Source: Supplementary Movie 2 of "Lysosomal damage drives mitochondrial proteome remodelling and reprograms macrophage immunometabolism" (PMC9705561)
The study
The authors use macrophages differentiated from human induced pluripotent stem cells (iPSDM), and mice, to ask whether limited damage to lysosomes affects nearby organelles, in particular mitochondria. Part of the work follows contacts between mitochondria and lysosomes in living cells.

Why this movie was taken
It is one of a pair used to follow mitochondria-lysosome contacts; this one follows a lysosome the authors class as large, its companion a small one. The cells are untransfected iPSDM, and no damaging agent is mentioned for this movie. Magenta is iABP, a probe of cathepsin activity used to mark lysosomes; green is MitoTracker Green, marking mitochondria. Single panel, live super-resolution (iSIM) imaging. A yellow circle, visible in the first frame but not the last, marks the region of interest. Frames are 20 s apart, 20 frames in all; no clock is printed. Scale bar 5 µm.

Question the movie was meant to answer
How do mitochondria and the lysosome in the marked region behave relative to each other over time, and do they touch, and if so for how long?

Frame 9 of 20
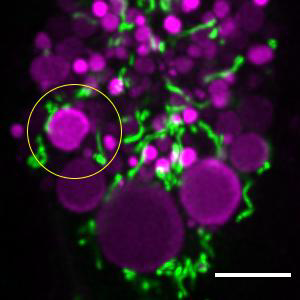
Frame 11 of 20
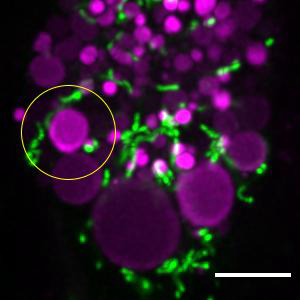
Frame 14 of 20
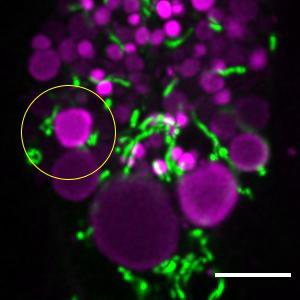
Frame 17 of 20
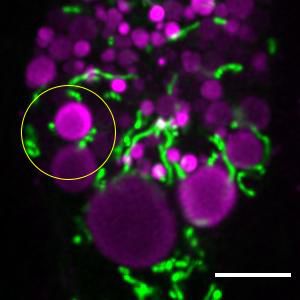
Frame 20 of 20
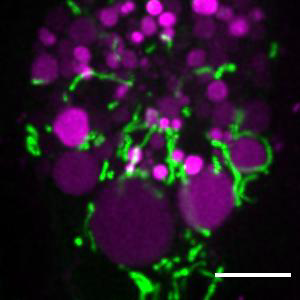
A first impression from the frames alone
A rod-shaped body carries both cathepsin and mitochondrial signal for about 3 minutes, and a round lysosome beside it is replaced by a broader double-labelled rod. Seen: from about 180 s a narrow rod, roughly 1.5 µm long, shows iABP and MitoTracker Green together in nearly every frame, in line with the mitochondrial strand it lies on. A round cathepsin-rich lysosome sits beside it to about 340 s. At 360-380 s no separate round body is visible and the rod is broader and richer in iABP. The notes describe only round lysosomes and side contacts. Established: lysosomes can tubulate and flatten, and cathepsins outside lysosomes can cleave mitochondrial proteins. Inference: a lysosome may be stretching along a mitochondrion, a mitochondrial piece may be inside a degradative compartment, or active protease or probe may be associated with a mitochondrion even without added damage. Stacking in depth is the main ordinary explanation, but overlap that keeps a rod shape for this long merits a check.

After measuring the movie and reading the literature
Apparent rod is two lysosomes crossing a mitochondrion
At this one spot in one cell, what looked like a rod carrying both lysosomal and mitochondrial dye is, when the colours are viewed separately, a thin mitochondrion overlapping two lysosomes, and the round one does not disappear.

First, what could not be tested. There is no raw z-stack, inhibitor control or single-dye control, so these pixels cannot say whether lysosome and mitochondrion touch or cross at different depths. Everything below concerns one spot in one cell.

The reader saw a white rod on a mitochondrial strand and proposed a stretching lysosome, a mitochondrion being digested, or cathepsin on the mitochondrion. The white is real, but it comes from merging two colours.

The cathepsin channel alone holds a round lysosome of about 0.8-0.9 µm and a small body of about 0.55 µm. Between them the signal dips in 12 of 12 frames, to 0.16-0.80 of the small peak. Synthetic single rods dip only to 0.88-1.00. My earlier argument that two blobs fit better than one is withdrawn, because synthetic rods also prefer two blobs; frame 17 was a tie. The mitochondrial channel alone shows a thin tubule extending past the lysosomes. White occurs where the tubule crosses them, so it takes the tubule's shape.

The round lysosome is not replaced. It is present in 12 of 12 frames, with small steps after frame 10 and a similar bright area at the end. Its centre was 0.37-0.59 µm from the tubule axis in frames 11-18 and is 0.04 µm away in frames 19-20, where green at its centre exceeds 200. A cut across it then shows a narrow green peak on a broad magenta plateau. In the merge, its middle turns white and looks like a broad rod.

Some measurements do not fit pure chance stacking. The small body is within 0.15 µm of a strand in 10 of 12 frames, against 19% of nearby area. But frames are not independent, the strand hardly moves, and jumps of up to 1.00 µm around frame 16 make its identity uncertain. It looks longer at frame 13. Whole-field overlap does not exceed that of shifted images here or in Movie 1.

Simple bleed-through is unlikely, and the colours were taken simultaneously. The paper defines contact as pixel overlap beyond 20 s and plots contacts lasting minutes; its EM found no gold in mitochondria of untreated cells. Lysosomes adhering to mitochondria were already imaged in PMC5670236, and contacts in neurons average 88 s (PMC7985376). This is an ordinary overlap; nothing here supports tubulation, digestion or protease on mitochondria.

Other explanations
1. A lysosome stretching into a rod along the mitochondrion: about 4%. For: the small body is longer at frame 13 (0.54 x 0.85 µm). Against: dip in 12 of 12 frames; fitted small-body length 0.51-0.68 µm in 10 of 12. Movement during exposure could explain frame 13 (inference). Two lysosomes joined by a thin, dim neck are not excluded.
2. A mitochondrial fragment inside a lysosome: about 3%. Against: the green is a strand extending beyond the lysosomes, and it lay off-centre before lying across the centre. Untested: z-stack, matrix or acidity marker.
3. Active cathepsin or probe on or in the mitochondrion: about 2%. Against: magenta has the form of two bodies and is dim on 29-45% of bright mitochondrial pixels. In the paper's EM, untreated cells show no endocytosed gold in mitochondria; gold is not a cathepsin, so this is indirect. Untested: cathepsin inhibitor and single-dye controls.
4. Bleed-through or channel shift as the full cause: about 1%. Against; the two colours were acquired simultaneously. A small fixed registration offset is untested.

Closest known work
Nearest: PMC5670236 (opened, passages): dual-colour SIM of lysosomes adhering to mitochondria or trapped in their network, for about 13 min. Same behaviour; other probes and cells.
PMC7985376 (opened, passages): contacts in human iPSC-derived neurons average 88 s; EM shows under 10 nm. Same kind; no EM here.
PMC9705561 (source, opened): same cells and dyes; counts such overlap as contact.
PMC4574298 (abstract only): tubular lysosomes in Drosophila muscle, a precedent for the stretching reading, which is not supported here.
PMC7722883 (abstract only): dual-labelling probe for mitochondria-lysosome interactions.
Left as new: nothing beyond one more example.

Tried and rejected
The better fit of two Gaussians than one was first used as evidence and is withdrawn: with a control, synthetic single rods also favour two Gaussians (mean BIC difference 9-31), and the real differences were 0.0-14.5. The dip is used instead; it was tested on idealised shapes with an assumed blur of 2 px. Half-maximum segmentation failed where the bodies merged. Whole-field overlap versus shifted magenta did not separate contact from crowding: real values lie within 2 sd of shifted ones in 12 of 12 frames across two movies. Same-frame versus other-frame strand distance was weak (median 0.08 vs 0.10 µm; 91% vs 62% within 0.15 µm), because the strand hardly moves.

